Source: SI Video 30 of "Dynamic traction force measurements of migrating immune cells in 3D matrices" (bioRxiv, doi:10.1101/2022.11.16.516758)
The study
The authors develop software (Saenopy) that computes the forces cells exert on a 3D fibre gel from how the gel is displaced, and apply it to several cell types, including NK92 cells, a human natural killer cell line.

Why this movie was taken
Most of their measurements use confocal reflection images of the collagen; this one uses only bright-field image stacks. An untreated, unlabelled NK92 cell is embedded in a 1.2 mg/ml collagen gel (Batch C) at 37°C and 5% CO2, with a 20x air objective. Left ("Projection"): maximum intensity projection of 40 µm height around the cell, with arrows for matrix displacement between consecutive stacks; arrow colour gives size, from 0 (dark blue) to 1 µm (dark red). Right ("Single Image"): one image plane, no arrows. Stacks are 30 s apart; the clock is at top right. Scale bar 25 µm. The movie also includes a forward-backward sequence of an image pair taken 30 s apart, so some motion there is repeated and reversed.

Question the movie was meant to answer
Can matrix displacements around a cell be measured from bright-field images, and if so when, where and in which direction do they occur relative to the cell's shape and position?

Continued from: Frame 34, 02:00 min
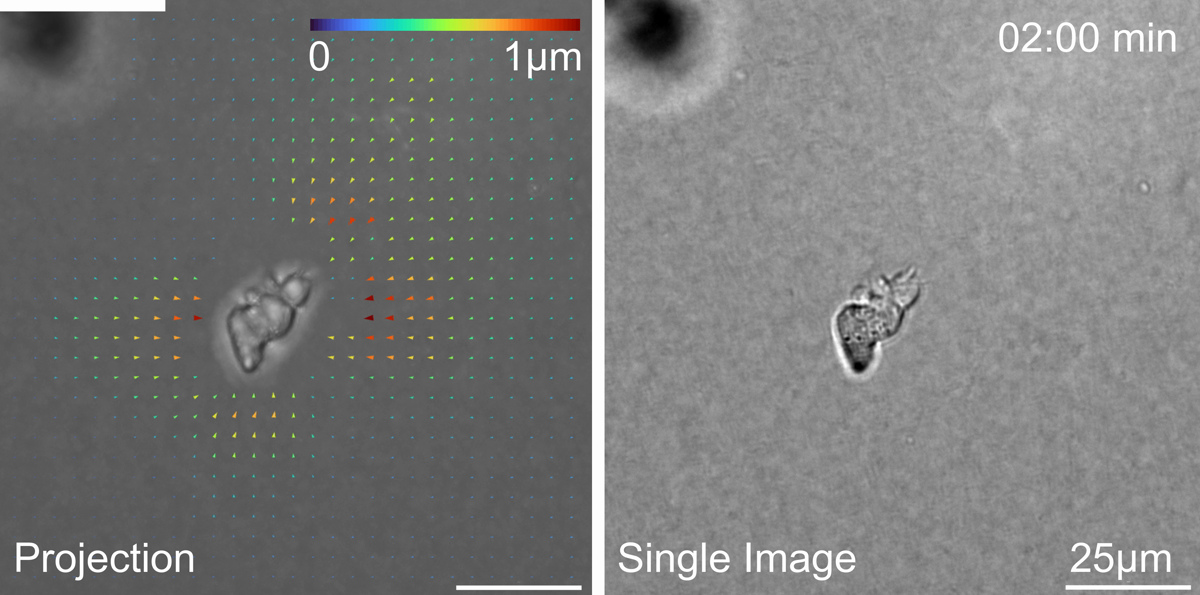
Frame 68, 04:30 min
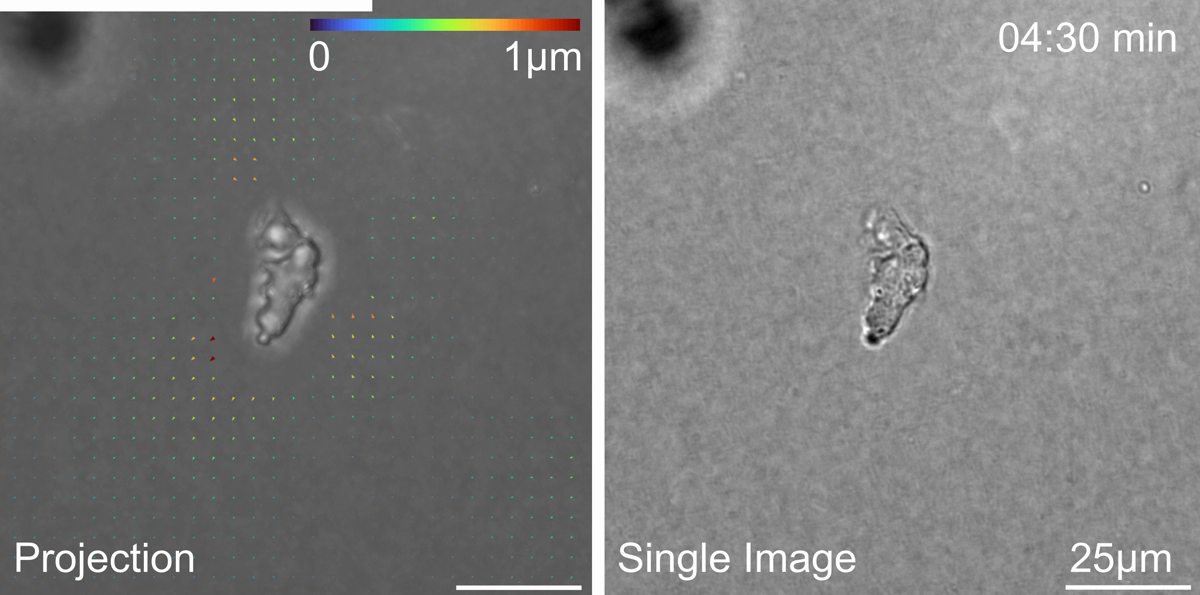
The replay swings the cell back and forth between pairs of known moments, first 02:00 and 02:30, then 03:30 and 04:00, then 04:00 and 04:30, so reversals of the cell here are not events. Seen side by side, the pulls have two geometries. At 02:00 collagen converges from both flanks as well as from ahead and behind. At 04:00 the flanks are nearly still, while gel ahead moves strongly toward the frilled front and gel beside the rear moves inward more weakly. The cell has probably turned its actomyosin contraction along its migration axis. Forces on so small a cell must nearly balance, so a weaker rear signal need not mean less force; stiffer or more broadly loaded collagen there, or loading outside the mapped region, could explain it.

By 04:30 the front, now with a rounded lobe, extends 3-4 µm while the tail tip moves under 1 µm, consistent with a rear still held. The arrows at 04:30 show gel ahead and on one flank of the tail still moving inward, while gel on the tail's other side seems to move slightly outward. So the rear grip is probably still loaded on one side. The arrows are short although their colours are high, and the gel texture moves by only 0.1-0.2 µm, so this is a weaker shift than the one at 04:00.

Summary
This NK cell crosses collagen by alternating protrusion, pulling and release, rather than by squeezing passively. From 00:00 to 01:30 it swaps side processes with little progress. From 02:00 it draws gel inward from all sides while advancing. By 04:00 it grips mainly at the front, moving collagen ahead toward itself while the rear lags. By 05:30 most of its volume has passed a notch, probably a pore; gel beside the tail, drawn in from 04:00 to 05:00, recoils in the same 30 s in which the tail jumps forward. From 06:00 to 08:00 it stalls with its waist nearly fixed and forks. From 08:30 to 10:00 it contracts, most strongly at 09:30, and its bulk shifts into the side branch during that pull. The gel stays drawn in until 10:30 and then recoils on all sides by 12:00, as the cell drops one lobe and rounds up. It builds a new front by 14:00 with almost no gel motion until then. The body moves about 32 µm by 12:30. Actomyosin contraction against gripped fibres probably powers the pulls, but neither was labelled. Later frames replay three pairs of earlier moments back and forth.

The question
The movie answers this largely. Bright-field stacks do reveal cell-centred displacements: they fade with distance, their main directions match the motion of gel texture in the single plane, and opposed inward motion at 02:00, 04:00 and 08:30-09:30 cannot be uniform drift. Each arrow describes the 30 s that follow its clock time. Inward bouts occur all round at 02:00, ahead of the front and beside the rear at 04:00, and around the branch, flanks and rear at 08:30-09:30. Outward motion appears beside a withdrawing process (03:30), at a jumping tail (05:00), beside a shortened branch (08:00) and all round a compacting cell (10:30-11:30). Little moves from 12:00 until 14:00. Size is less certain: colours often reach 1 µm, but texture in one plane shifts by 0.2-0.4 µm in the strongest bouts, and the ratio of arrow length to colour changes between frames. Frame-by-frame display scaling or motion along the optical axis could cause this, so colours should not be compared between frames. Arrows show 30 s changes, so steady tension is invisible, and no force values or cell-free control are shown.

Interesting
1. The fork resolves during a contraction, when bulk shifts from the rounded lobe to the side branch (09:30-10:00). The branch with the stronger nearby gel displacement wins, so grip might help choose the path. Confidence is low, from one event. Label nucleus and actin, follow many forks, and sever one branch's fibres by laser.

2. Gel beside the tail is loaded for a minute, then recoils in the same 30 s as the tail's 5 µm jump (05:00-05:30); tail advance again accompanies outward gel motion from 10:30 to 12:00. Rear release may limit speed. Confidence is moderate for the coincidence, low for cause, and the order is unresolved. Image faster with labelled integrin and myosin, and block each.

3. The best-resolved pull draws gel in by about 0.35 µm over 08:30-10:00 and returns it almost fully by 12:00. That is one elastic episode of about 3.5 min, in line with the 3-5 min contractile phases the authors report for these cells, which blebbistatin and Y-27632 reduce. Confidence is moderate for the episode, low for any rhythm. Measure deformation against a relaxed reference state over hours, with a Rho or myosin reporter, with and without ROCK inhibition.

